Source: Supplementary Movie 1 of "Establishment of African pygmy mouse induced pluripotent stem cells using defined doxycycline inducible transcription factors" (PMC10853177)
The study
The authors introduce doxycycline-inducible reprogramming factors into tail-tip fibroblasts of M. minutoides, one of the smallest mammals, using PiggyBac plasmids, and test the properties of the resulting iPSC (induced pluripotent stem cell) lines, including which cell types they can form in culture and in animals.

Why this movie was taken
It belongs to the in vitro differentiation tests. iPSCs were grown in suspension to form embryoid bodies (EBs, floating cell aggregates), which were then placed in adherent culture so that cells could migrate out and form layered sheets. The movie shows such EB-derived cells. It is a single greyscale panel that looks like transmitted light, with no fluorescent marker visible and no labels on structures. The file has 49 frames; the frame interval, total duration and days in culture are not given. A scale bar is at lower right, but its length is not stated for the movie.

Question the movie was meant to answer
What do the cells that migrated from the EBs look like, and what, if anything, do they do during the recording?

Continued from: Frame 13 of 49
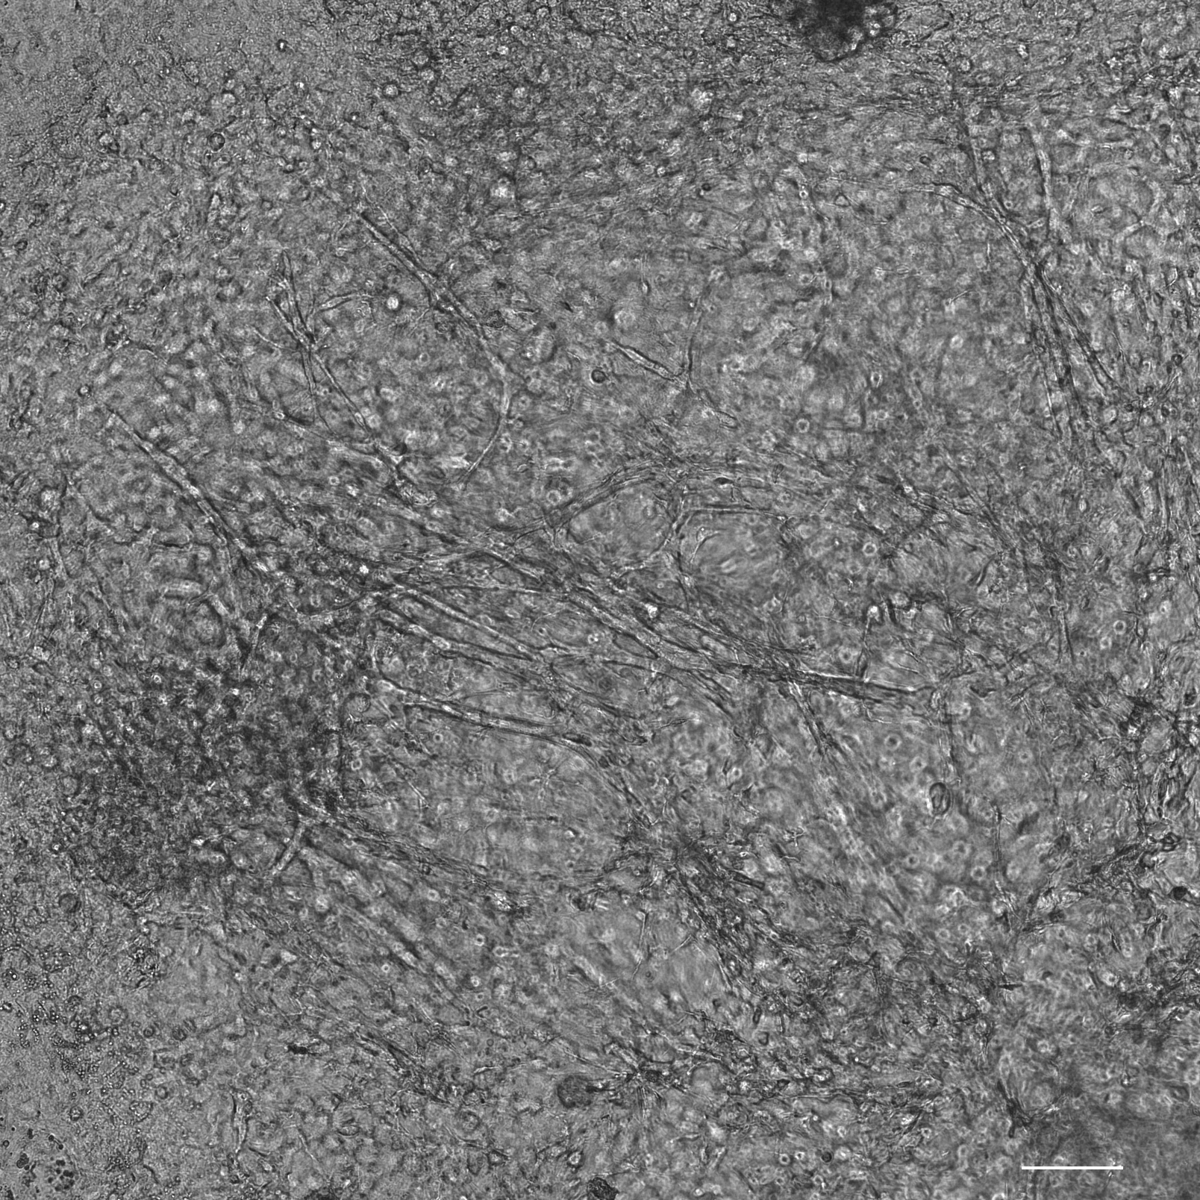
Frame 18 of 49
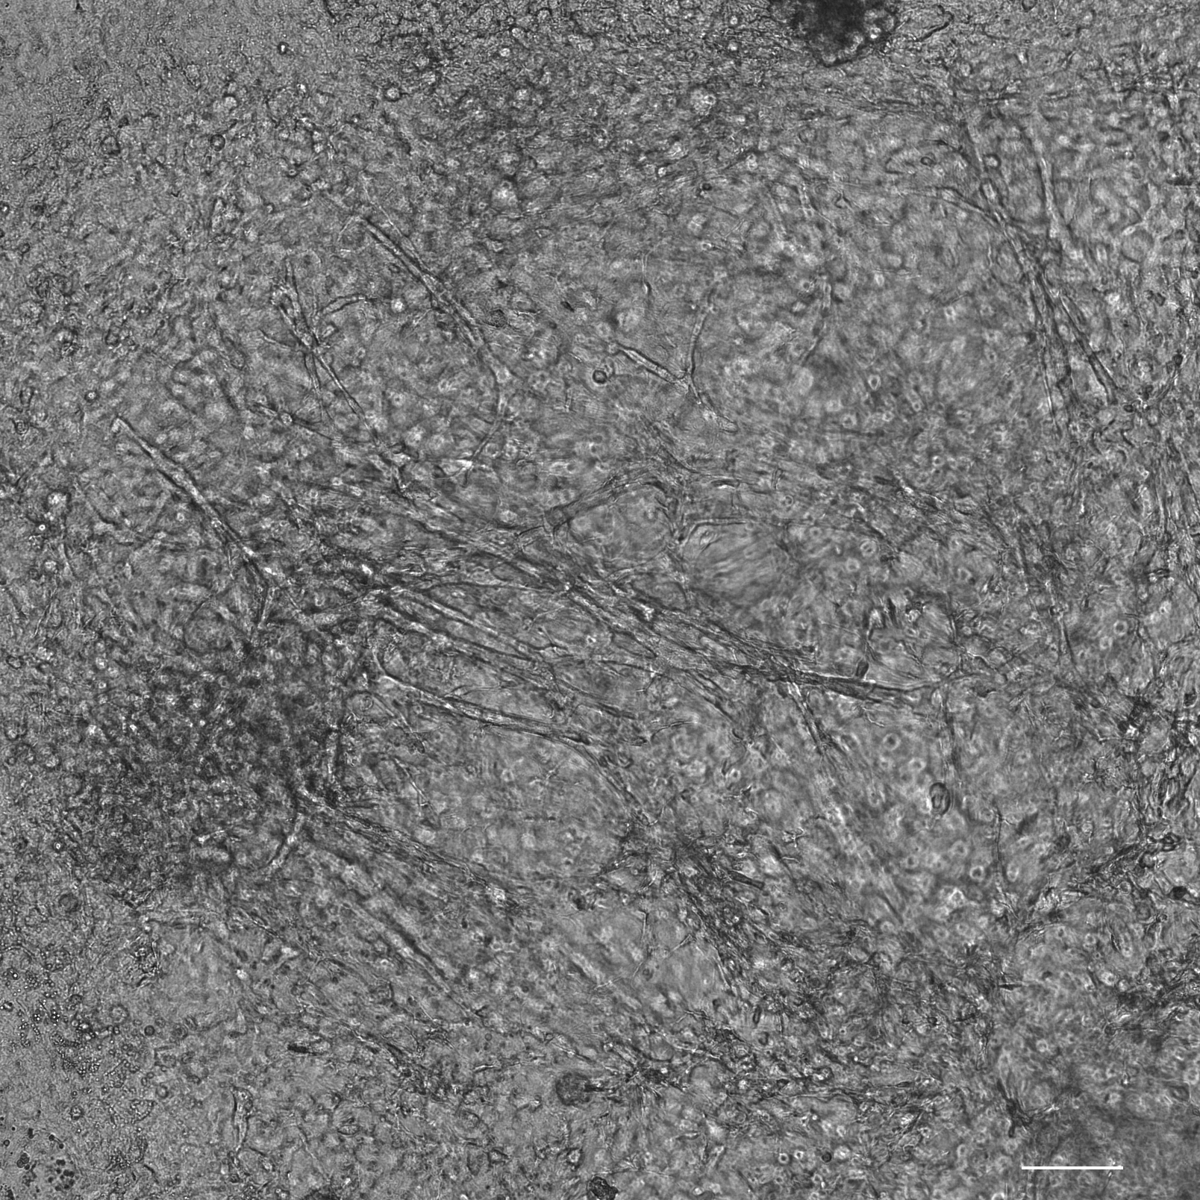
The outgrowth has contracted again, one frame ahead of the pull I expected around frame 19, so this looks like repetitive beating. The sheet rests almost still until frame 17, then in frame 18 the long fibre above the dark cell mass jumps down and inward while the bundle root on the mass's lower edge moves up. The upper-left fibre's curved lower end fades as in frame 10, so the layer also tilts through focus. The tissue between the clump at the top edge and the central bundle is pulled toward the bundle too, and the clump shifts with it, whereas the lower margin and the bundle's far tip stay nearly fixed.

The gap is about eight frames, after about nine before it. Spontaneously excitable muscle probably paces itself through repeated depolarisation and calcium release, though the timing of so few beats isn't yet secure.

The long fibre above the mass moves largely as a unit, shortening by only about 3%, so it may be mostly dragged. Contracting cells probably lie in or near the mass and also in the far tissue, leaving cardiac and skeletal muscle both possible.

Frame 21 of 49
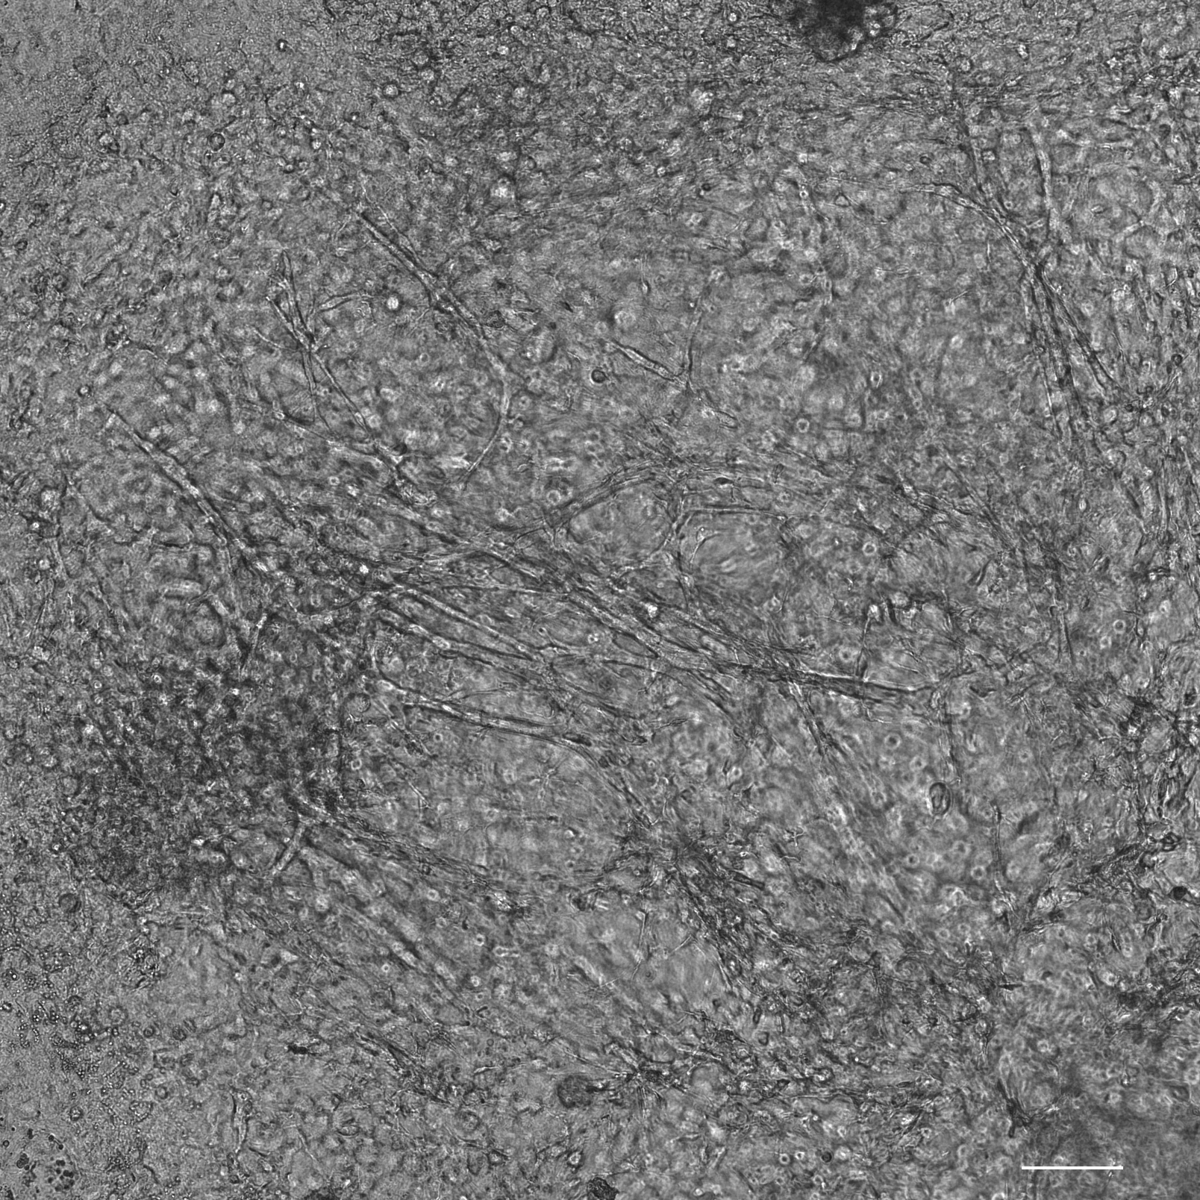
The outgrowth has completed another contraction and relaxation, so it is very probably beating spontaneously. After the pull in frame 18, the tissue between the clump at the top edge and the central bundle moves on to its greatest displacement in frame 19, when the upper-right bundle is shortest and the small spiky cell becomes crisp, while the tissue around the dark cell mass is still largely drawn inward. By frame 21 the long fibre above the mass has slid back up and outward, the bundle root on its lower edge has dropped, and the upper-left fibre's curved end is back in focus. The clump also eases back.

This order, a fast pull by the mass, a later peak in the far tissue, then a slower release, repeats frames 10 to 13. The delay could be a mechanical lag or excitation spreading between coupled cells; the sampling can't tell, though local shortening of the far bundle makes purely passive dragging less likely. Release probably follows calcium clearance and elastic recoil. With eight-frame spacing, the next pull should come near frame 26. Cardiac versus skeletal identity remains open.

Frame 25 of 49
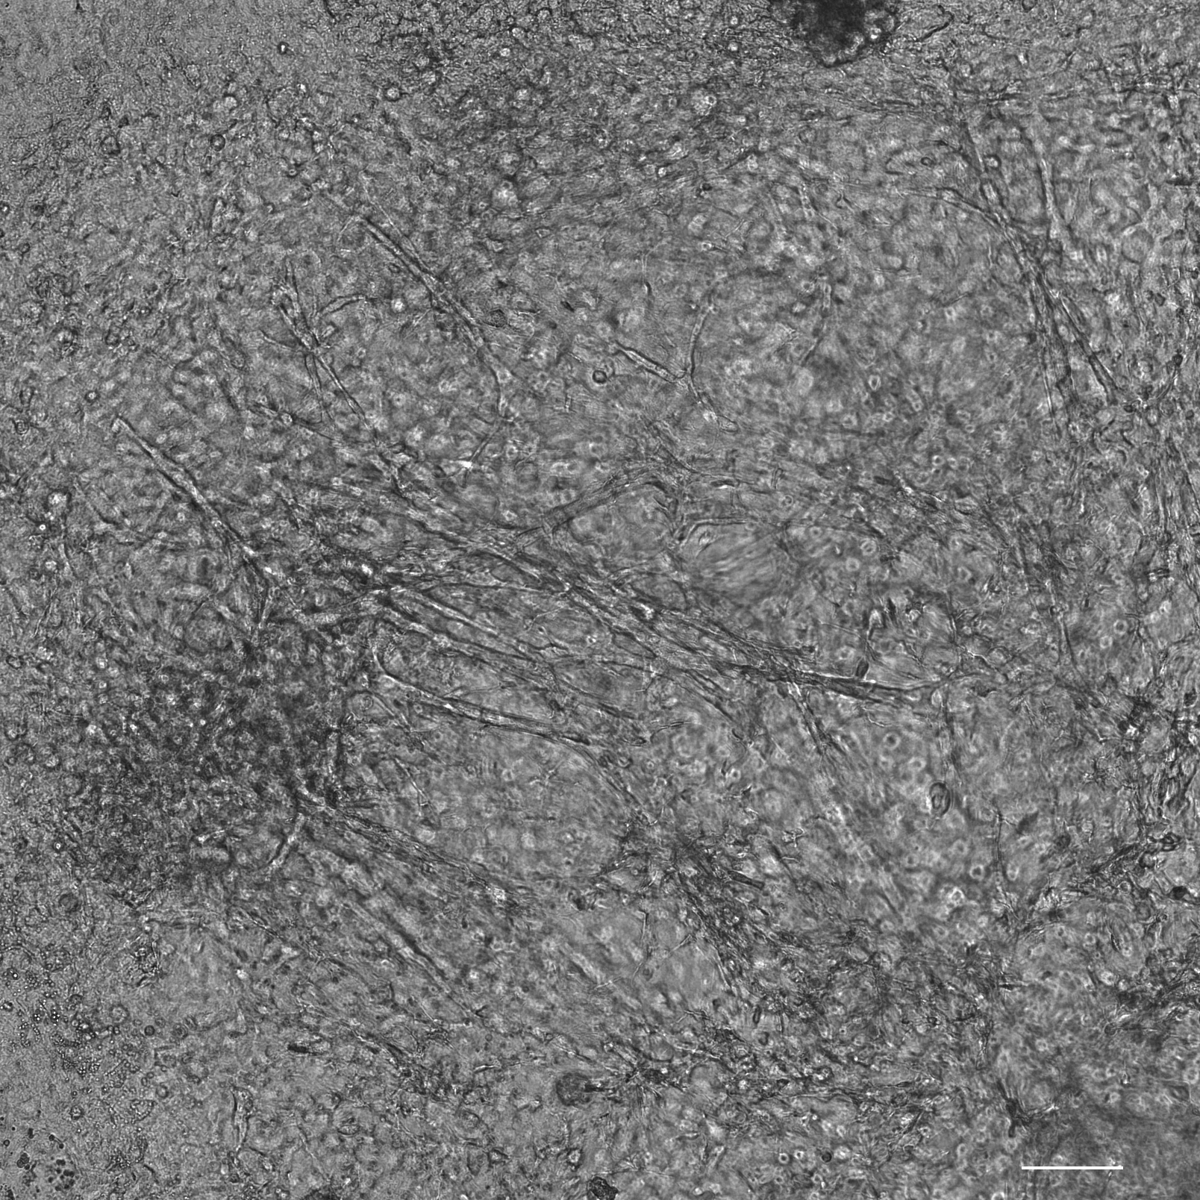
The outgrowth has contracted again, and the beat is now convincing. The tissue rests through frame 23, begins to move inward by frame 24, and in frame 25 is strongly drawn in: the long fibre above the dark cell mass has moved down and inward and the bundle root on the mass's lower edge has jumped upward. The tissue between the clump at the top edge and the central bundle has hardly started in frame 24 but is well displaced in 25, so the mass again leads. The lower margin stays nearly fixed.

The pull came about seven frames after the last, against about eight before and nine before that. The early start already visible in frame 24 makes a steady period read in whole frames unlikely, so the cells are probably speeding up. They seem to pace themselves, probably by spontaneous depolarisation triggering calcium release.

The small spiky cell beside the central bundle blurs in frame 24, as this new pull begins, so its fading belongs to the contraction and not to a late recoil. Tissue above and below converges on the mass, which supports a force source there; the far tissue may hold another. Cardiac versus skeletal identity stays open.

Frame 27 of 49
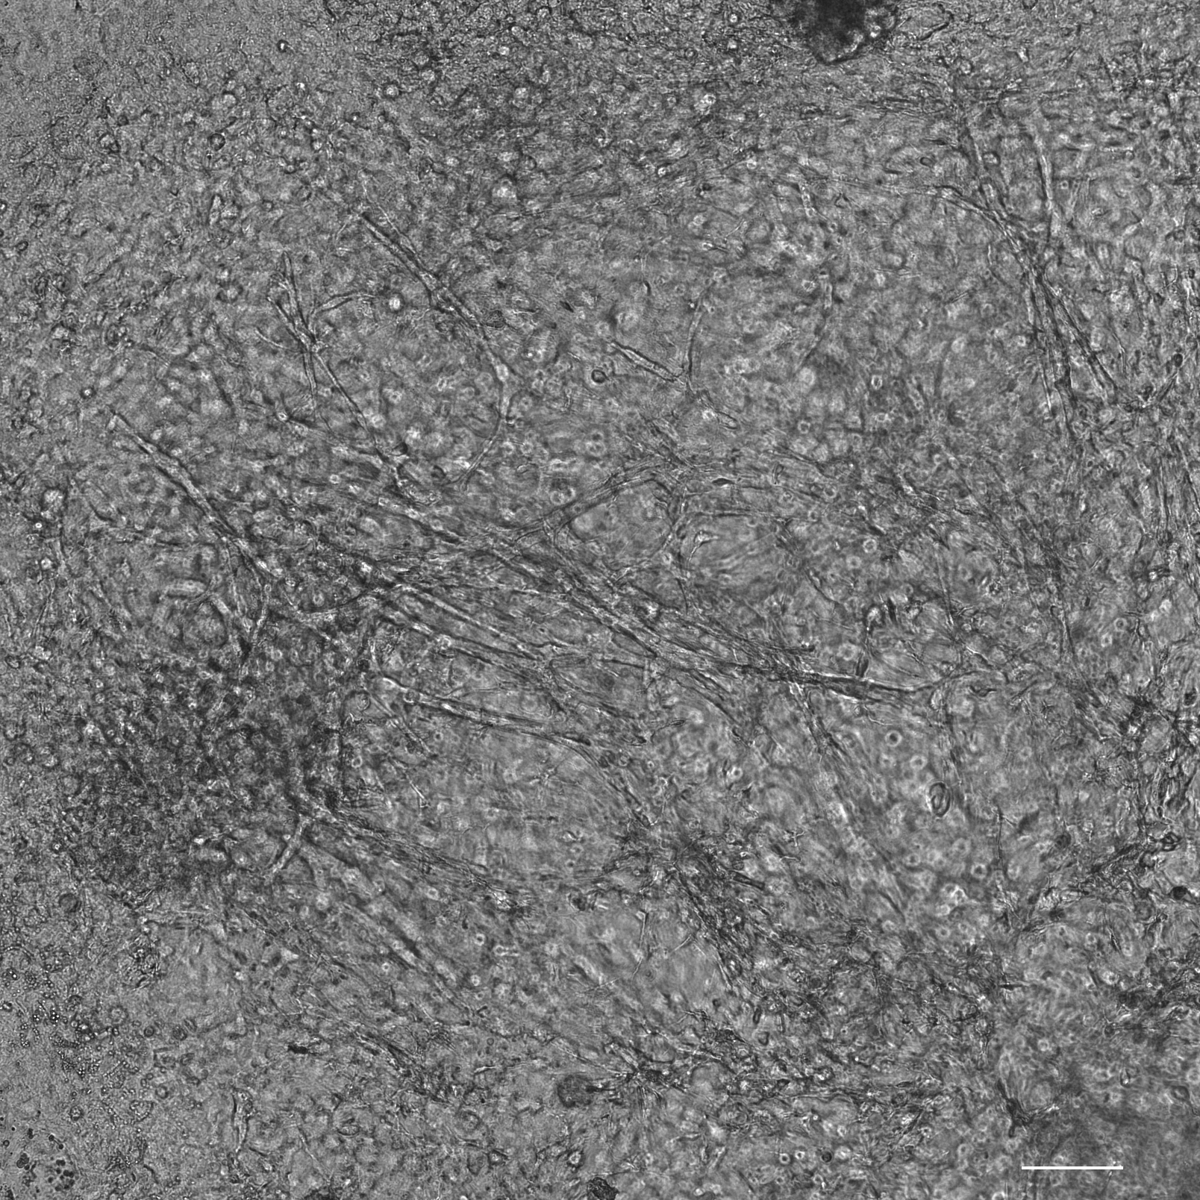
The contracting tissue is letting go again, so the beat that began around frame 25 now has its release. Near the dark cell mass the outgrowth is still mostly drawn inward in frame 26, and by frame 27 the bundle root on the mass's lower edge and the long fibre above it have slid roughly half-way back. Opposite edges back away from the mass together, as expected if cells in or near it stop pulling and stretched neighbours and matrix recoil.

The tissue between the clump at the top edge and the central bundle runs later: it reaches its greatest displacement in frame 26, with the upper-right bundle at its shortest, and by 27 has given back only about a third. The small spiky cell is crisp in frame 26, again one frame after the pull, so the sequence of earlier beats holds. As the layer tilts back, the upper-left fibre's curved lower end sharpens and short fibres surface at the mass's upper edge.

In other muscle cells, pumping calcium back into stores ends each contraction and readies the next, which here should come around frames 32 to 33. Cardiac versus skeletal identity remains open.

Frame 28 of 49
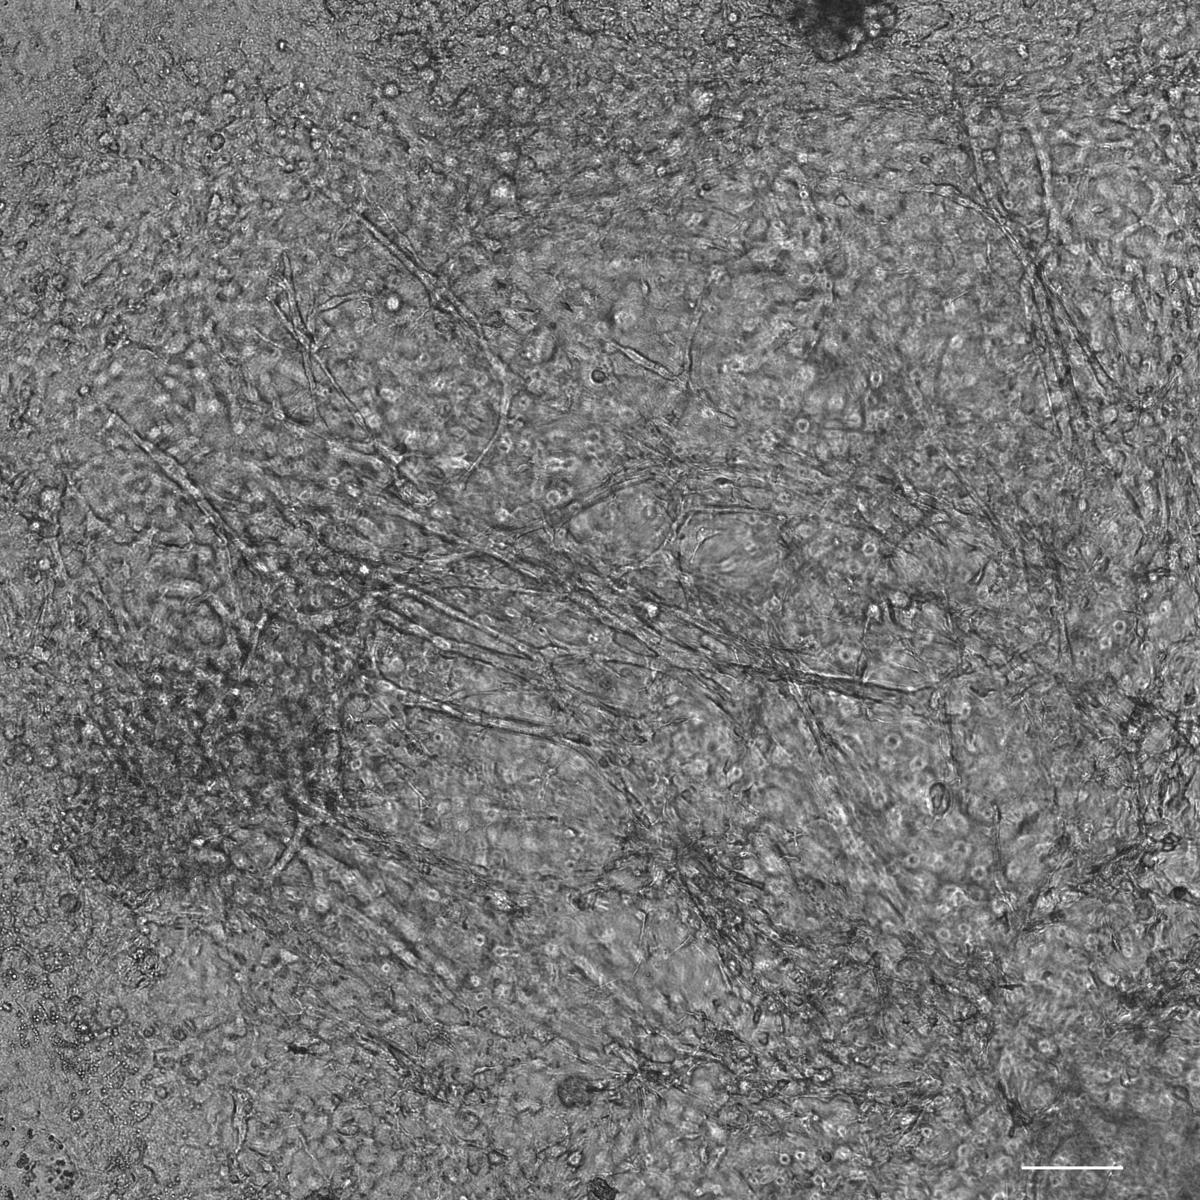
The outgrowth is finishing its relaxation, three frames after the pull, the same delay at which the two earlier beats had recovered. The long fibre above the dark cell mass slides a little further up and outward, and the upper-left fibre's curved lower end sharpens. These steps are much smaller than the inward jump in frame 25, so release is again slower than the pull.

The larger movement is now far from the mass. The tissue between the clump at the top edge and the central bundle slides back toward the clump by about 7% of the scale bar's length, and the upper-right bundle lengthens almost to rest. A set of slender fibres right of the central bundle comes into focus as a short one fades, so that part of the sheet is tilting back too. This late recoil mirrors its late pull. Tissue dragged slowly through a compliant matrix could lag this way, but a bundle that shortens and then re-lengthens locally fits a second contracting site that is excited, and relaxes, slightly later. The muscle type stays open.

